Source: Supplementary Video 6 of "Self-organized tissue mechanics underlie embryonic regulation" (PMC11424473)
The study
The authors cut, drug-treat or obstruct cultured quail embryos (collected at stage XI), film tissue motion, and test what mechanical forces along the margin between embryonic and extraembryonic territories do in early development.

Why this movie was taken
It is the longer-term comparison of posterior epiblast halves that differ in the state of their cut edge. Embryos express membrane-bound GFP (grey) and were bisected with a UV laser. Left, "Fixed boundary": the cut edge is attached to the vitelline membrane. Right, "Free boundary": repeated laser cuts release the edge when it reattaches; red text and dashed lines mark cuts. Top row: cartoons, not data (magenta, active contractility; green, passive tension). Middle: fluorescence. Bottom: deformation map from tracked tissue motion, starting as a square grid; red is contraction, blue expansion. Posterior is presumably down. The caption says 8 h of imaging; the general frame interval is 6 min, but 93 frames would then span about 9 h, so exact timing is unsure. No clock or scale bar is visible in the two frames seen.

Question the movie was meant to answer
How do the shape and deformation of a posterior half change over several hours when its cut edge is attached or kept free?

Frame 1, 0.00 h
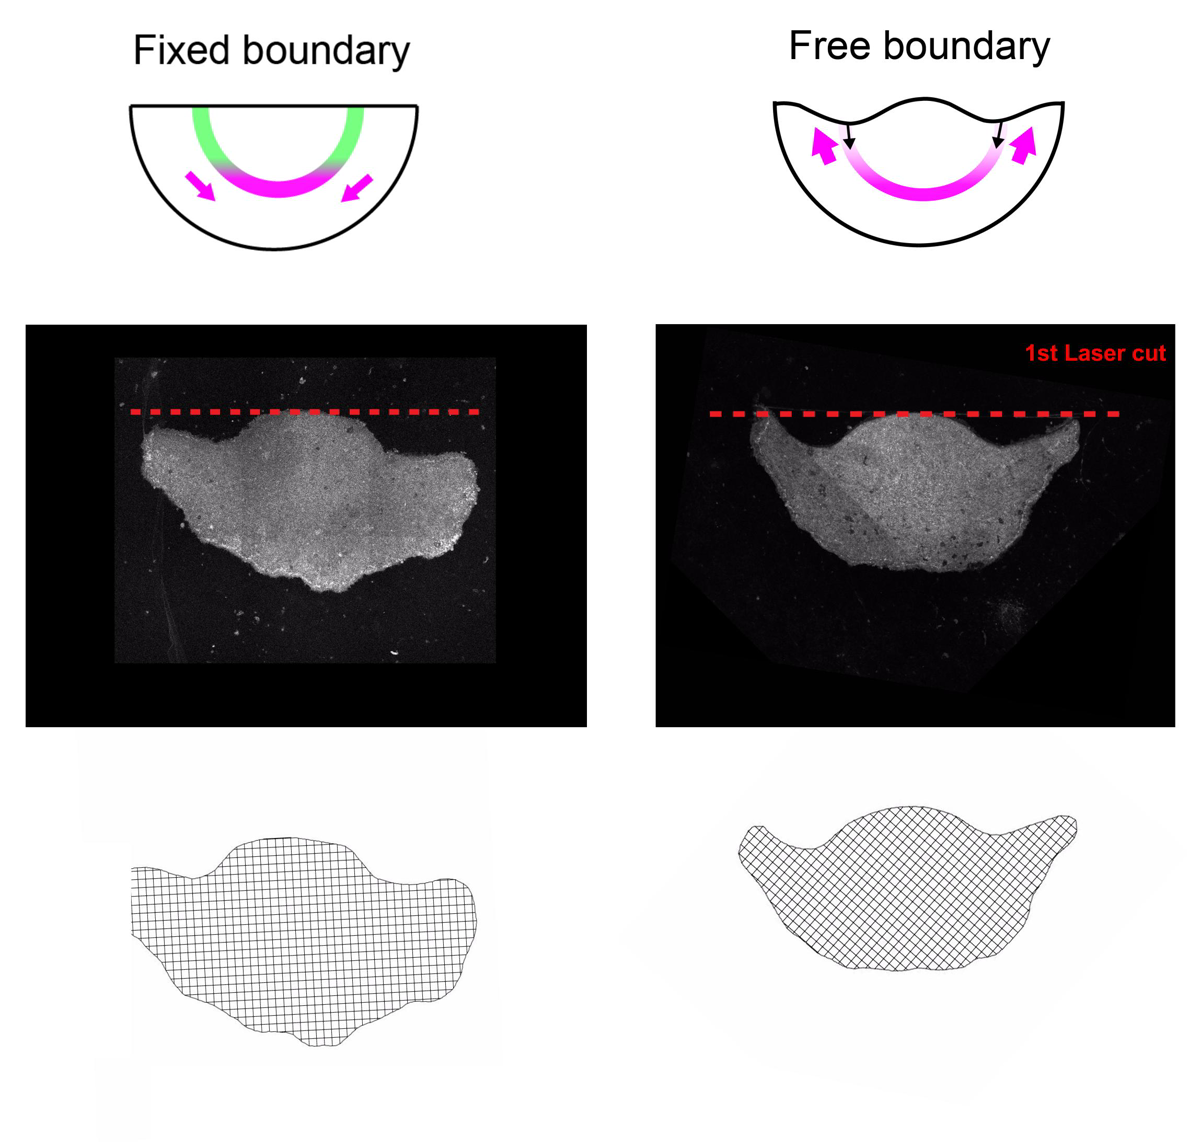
The system is the posterior half of a quail epiblast, an epithelial disc cultured on its vitelline membrane. It comprises embryonic cells in the centre, extraembryonic cells around them, and a ring-shaped margin between the two. Work in quail proposes that supracellular actomyosin contracts along this margin, most strongly at the posterior, pulling tissue toward the midline to form the primitive streak while the rest of the margin is stretched; force maps inferred in chick do not show such a ring and place the strongest forces at the midline [PMC10699781]. Meanwhile, extraembryonic edge cells normally crawl outward on the membrane [PMC9490332], keeping the disc under tension.

Bisection opens the ring. If the cut edge attaches, the severed margin ends have an anchor to pull against; if it stays free, they can shorten with little resistance. The experiment asks whether this mechanical difference alone changes where tissue contracts.

Both halves have just been cut, and neither edge is straight: embryonic tissue bulges between two indentations, with extraembryonic horns at the flanks. The indentations probably mark where severed margin ends have retracted under existing tension, so the two halves start out similar. Membrane GFP shows continuous epithelium in both, and although the free half is brighter centrally, straight tile-like shading makes the territory border uncertain. The square grids record no deformation yet; they only set the reference.

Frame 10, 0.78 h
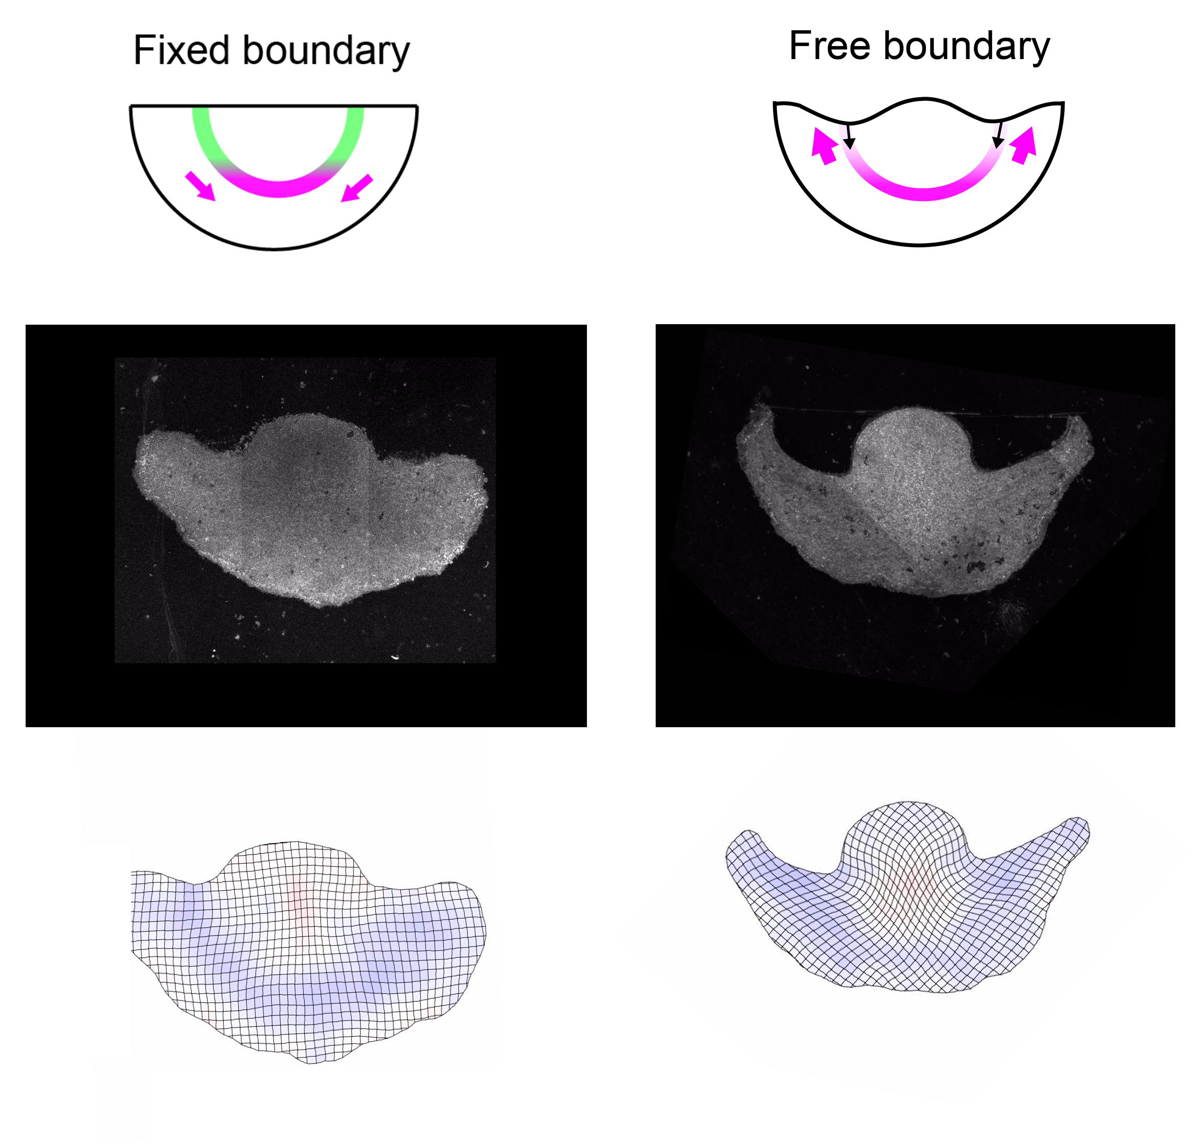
The two halves are already diverging, because a free edge lets the severed margin ends be drawn posteriorly and toward the midline. In the free half, both indentations deepen steadily, and the embryonic tissue between them narrows into a rounded dome while its tip stays near the cut line. Its central grid squares become tall, narrow diamonds with only faint contraction, so this tissue mainly converges and elongates rather than losing area. The attached half keeps its broad bulge, and its grid bends only slightly, with a faint contracting midline streak.

Extraembryonic tissue expands in both halves, as the crescents of expansion and the outward-moving posterior edges show, so the contrast is probably not due to failed spreading. Elastic recoil usually takes seconds to minutes; this gradual change more likely reflects continued margin contraction against little resistance, although slow viscous relaxation could contribute. Myosin is not labelled, so whether contractility itself has changed remains open.

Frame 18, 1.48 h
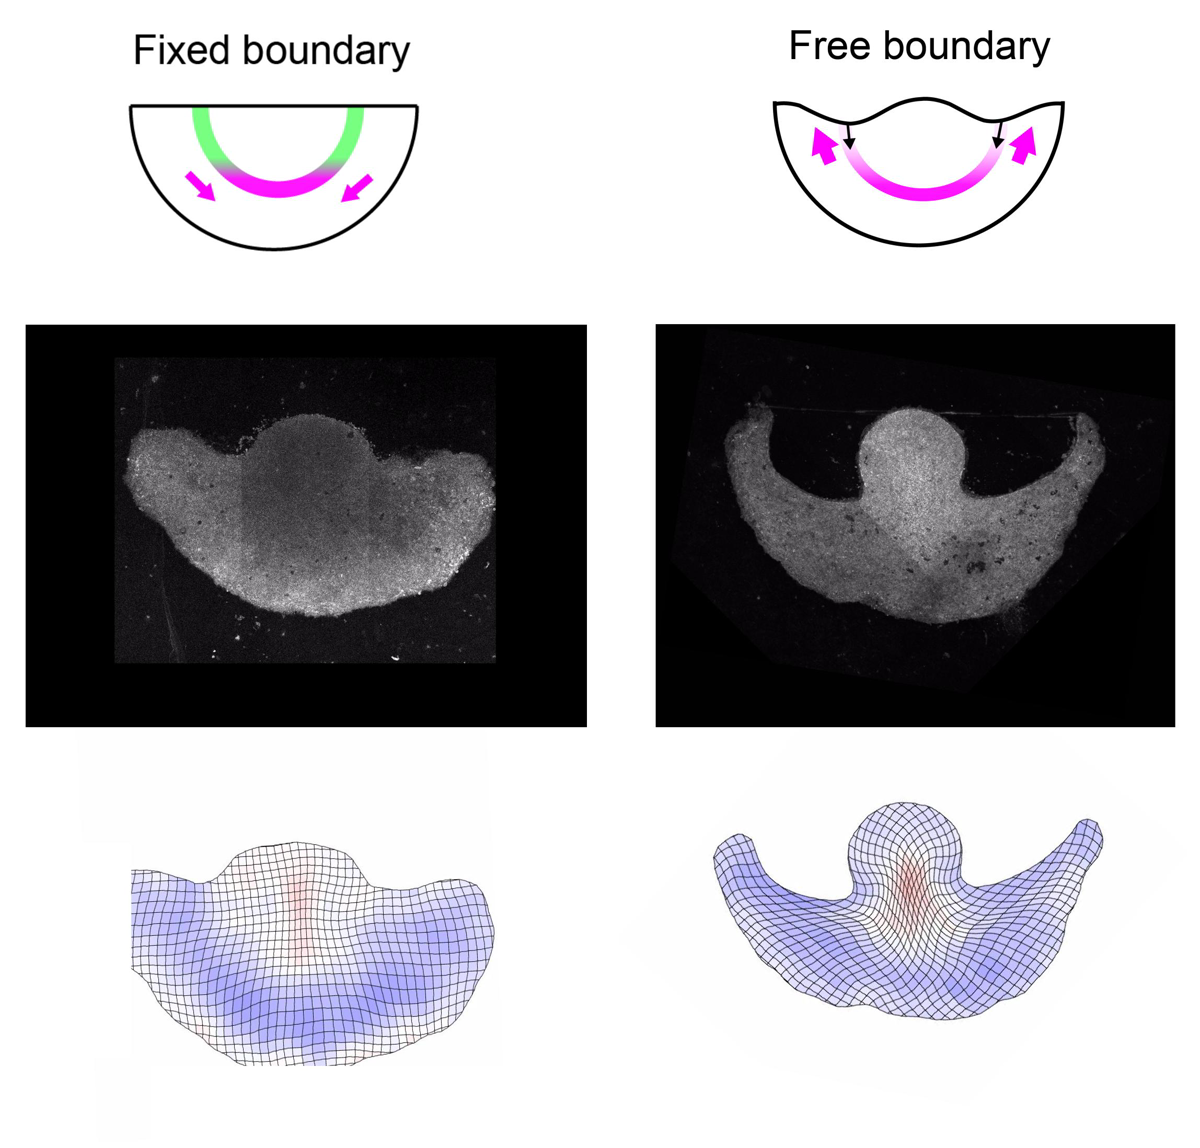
In the free half, flanking tissue keeps converging on the midline, now pinching the embryonic dome at its base. The indentations move posteriorly and closer together without a jump, so sustained margin shortening explains this better than recoil, although slow relaxation is not excluded. The grid's contracting focus strengthens behind the dome, so area loss now accompanies the convergence and elongation that dominated earlier. Squares beside it stretch toward the midline as tissue is drawn in, while the dome itself expands slightly.

The attached half also contracts along its midline, but in a narrow, faint line, and its bulge barely changes shape. This could be an early streak-forming axis; in other avian embryos, cells there intercalate, constrict apically and ingress, but individual cells are not resolved here. Expansion intensifies in a crescent around its embryonic territory, and both halves' posterior edges advance. Spreading therefore continues with either edge, while the free edge permits much greater embryonic convergence.

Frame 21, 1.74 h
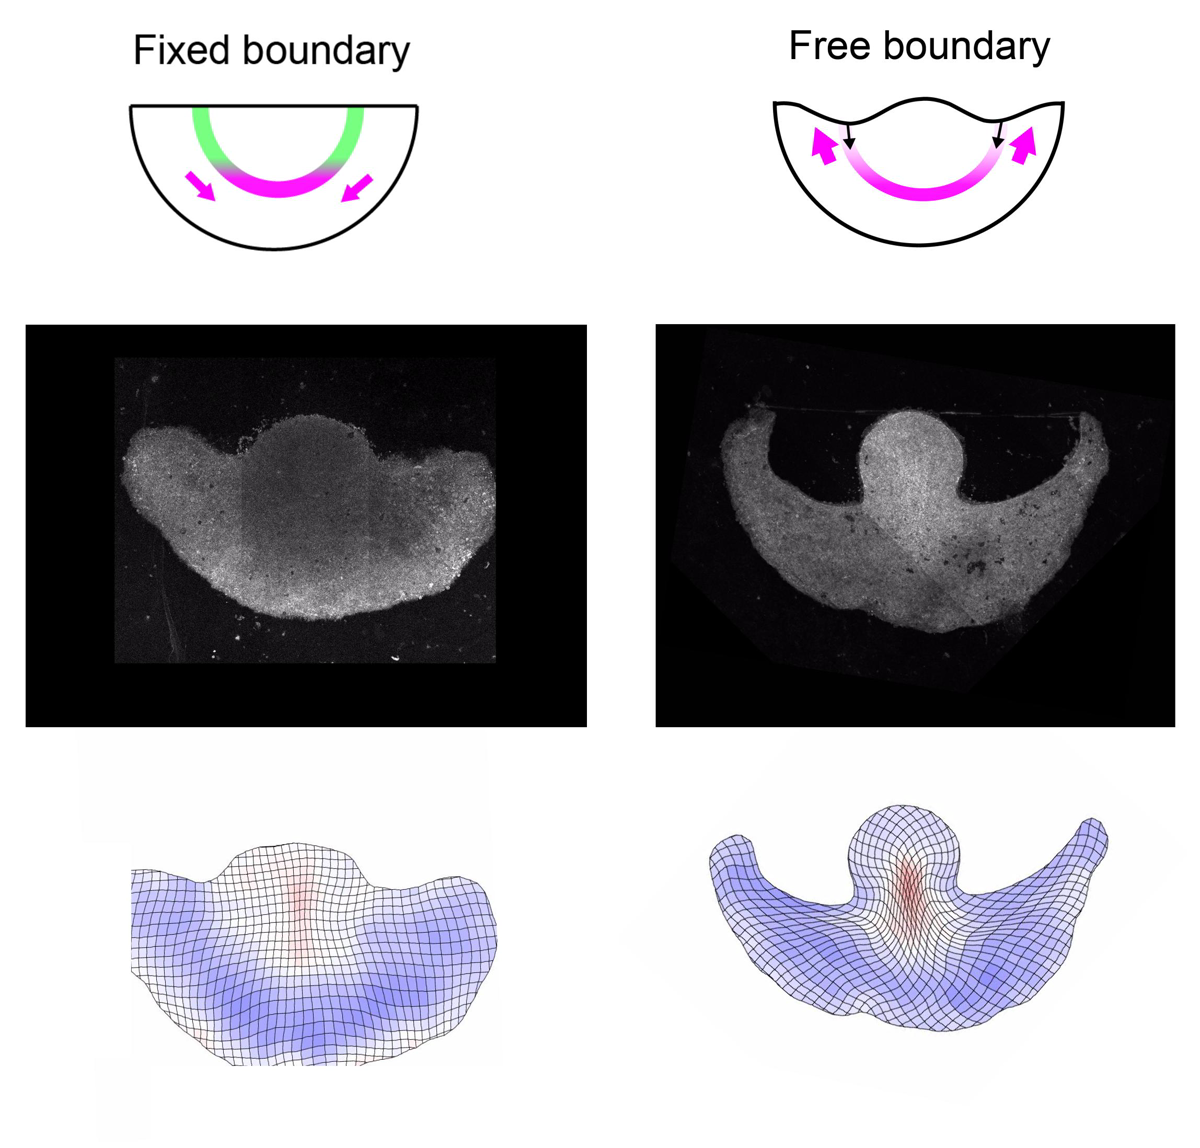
In the free half, area loss continues along the midline even though the outline of the embryonic tissue hardly changes. The contracting focus deepens behind the dome and lengthens a little posteriorly, but the pinched base keeps nearly the same width and the indentations shift posteriorly only slightly. The rapid reshaping of the cut edge has therefore slowed, which fits either margin contraction meeting growing resistance or viscous relaxation running down. The midline focus persists regardless, probably through cells constricting apically or leaving the surface in a streak-like zone, although neither is resolved here. The map appears to accumulate deformation, so its deepening shows continuing contraction, not necessarily faster contraction.

In the attached half, the midline line strengthens weakly and the bulge holds its shape, consistent with an anchored edge resisting convergence. Extraembryonic tissue keeps spreading in both halves: the posterior edges advance and the free half's horns move apart, so outward traction persists as the midline contracts.

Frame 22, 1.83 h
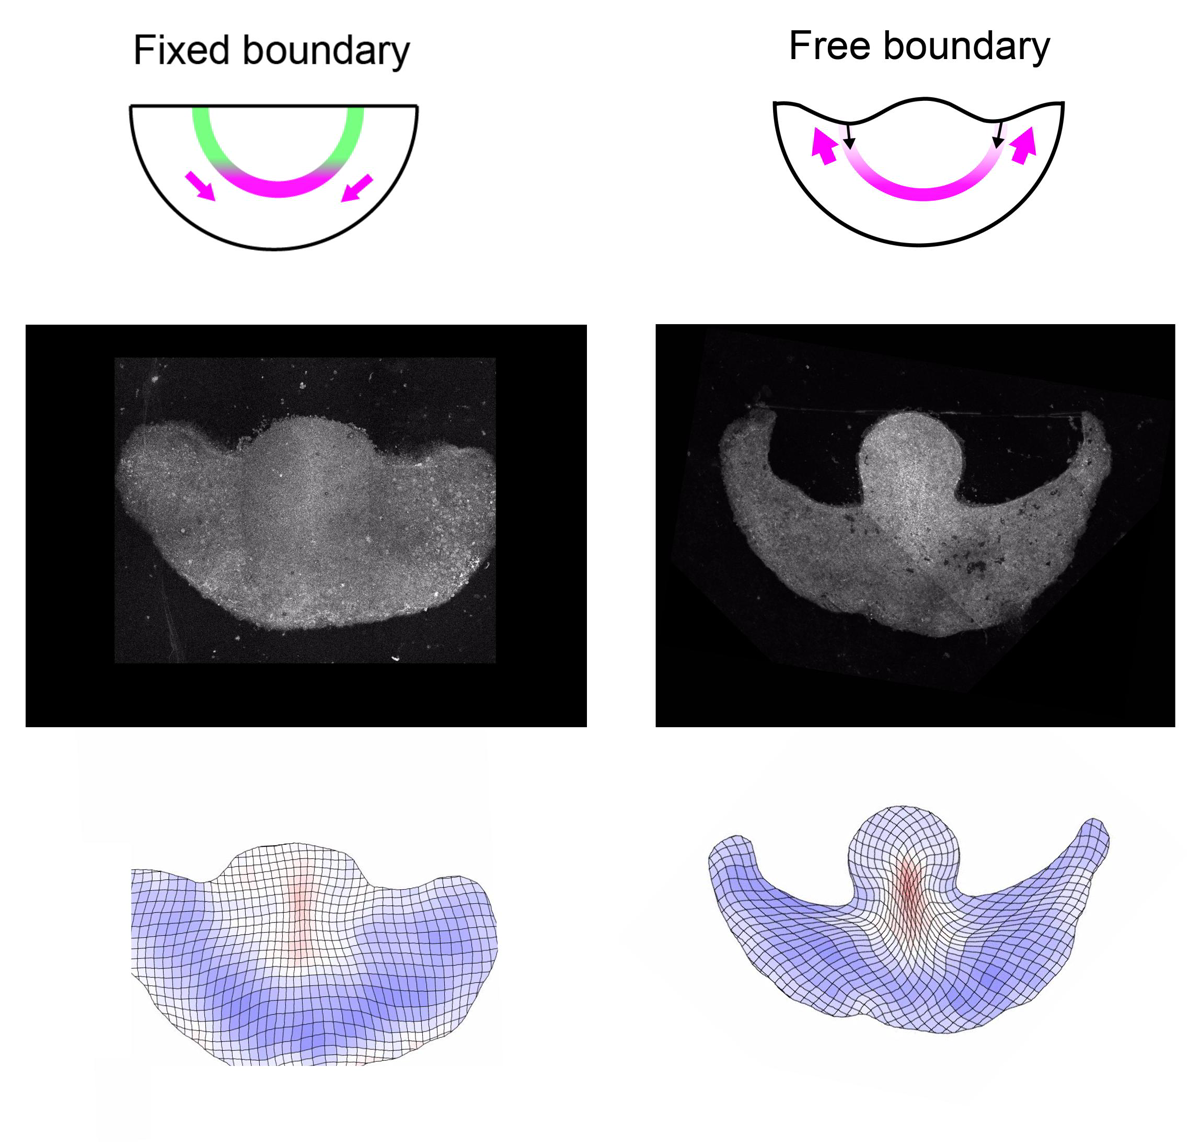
Neither half changes its mechanical course over this single interval, but membrane GFP in the attached half now shows a midline band that earlier frames hid. The band runs from the bulge back through the embryonic tissue, roughly along the narrow contracting line in the grid. This supports the idea of an early streak-forming axis: cells that are narrowing, crowding or thickening would pack more membrane into each unit of area.

The band did not form in these few minutes. The embryonic territory had been dimming since the cut, then brightens by about a third at once, as a refocus would cause, while the tracked grid moves no more than in the interval before. Large rounded cells also become visible in the extraembryonic flank, probably yolk-rich. The outward step of its posterior edge, roughly four to eight times the usual advance per frame, is therefore almost entirely focal and reveals thin leading tissue instead of faster spreading.

In the free half, the pinched base holds its width, contraction deepens slightly at the midline, and the horns creep outward, consistent with the slowdown noted before.

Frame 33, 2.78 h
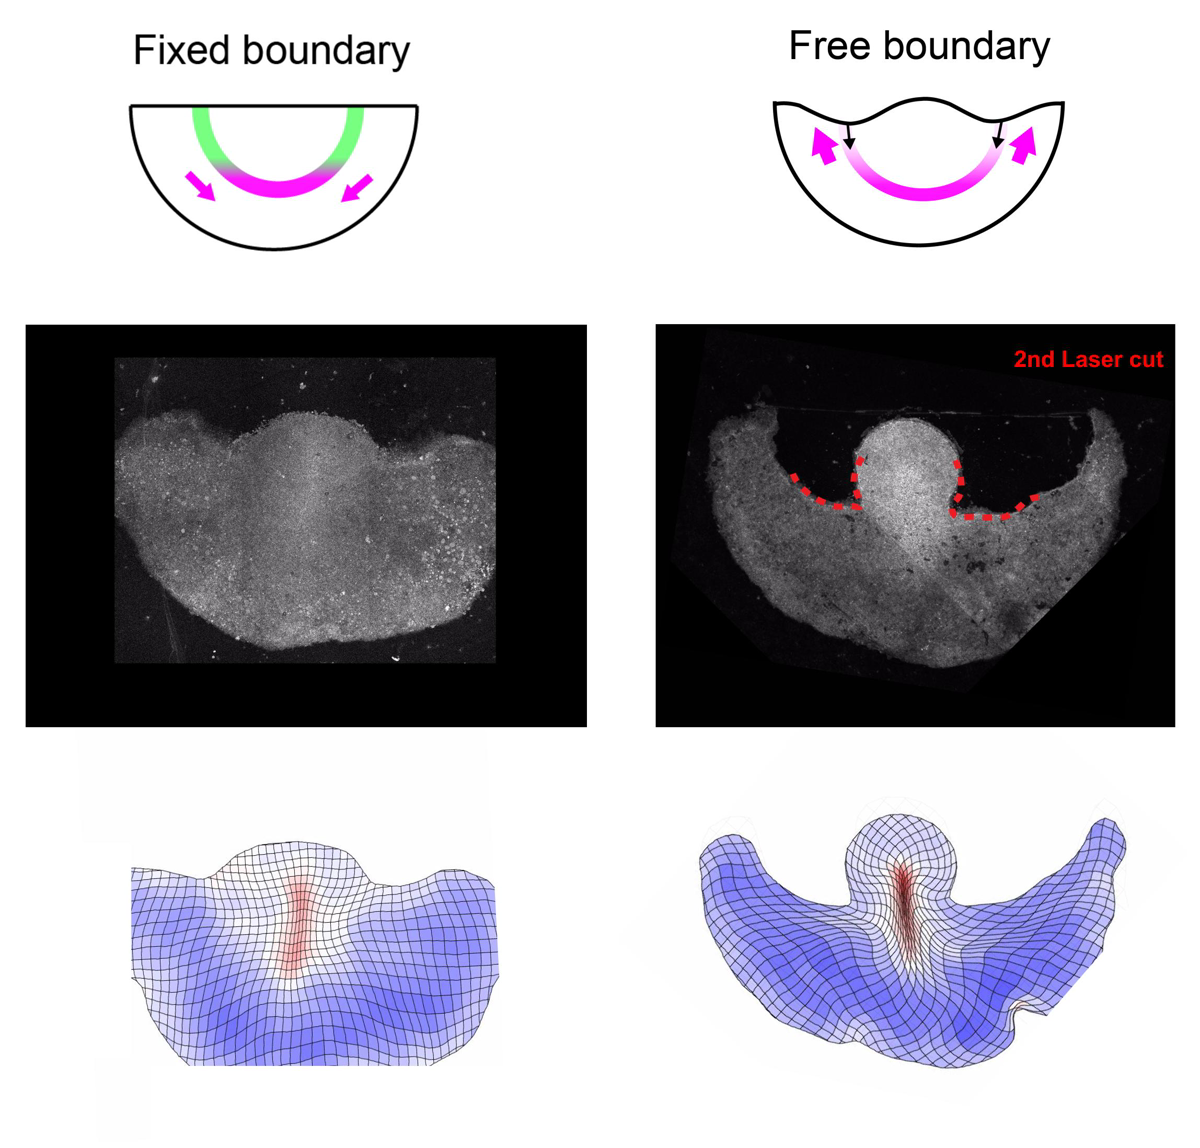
In the free half, contraction along the midline continues as the cut edge stops reshaping. One indentation stays where it was, the other drifts posteriorly until about 2.3 h and then halts, and the pinched base keeps its width, while the contracting focus darkens and lengthens posteriorly into a narrow slit, with flanking squares pulled toward it. A second laser cut is now marked along the base and both indentations, and such cuts were made where the edge reattached. Adhesion to the vitelline membrane therefore probably contributed to the stall I earlier attributed only to tissue resistance or viscous relaxation; the cut's effect is not yet visible.

The attached half's midline contraction also strengthens and lengthens, and its squares narrow there, yet the bulge stays broad. Both halves thus build a streak-like axis, but convergence is much stronger in the free one. Extraembryonic expansion deepens in both as their posterior edges advance. The free half's edge has reached the imaged field's limit, so the small posterior fold in its grid is probably a tracking artefact.

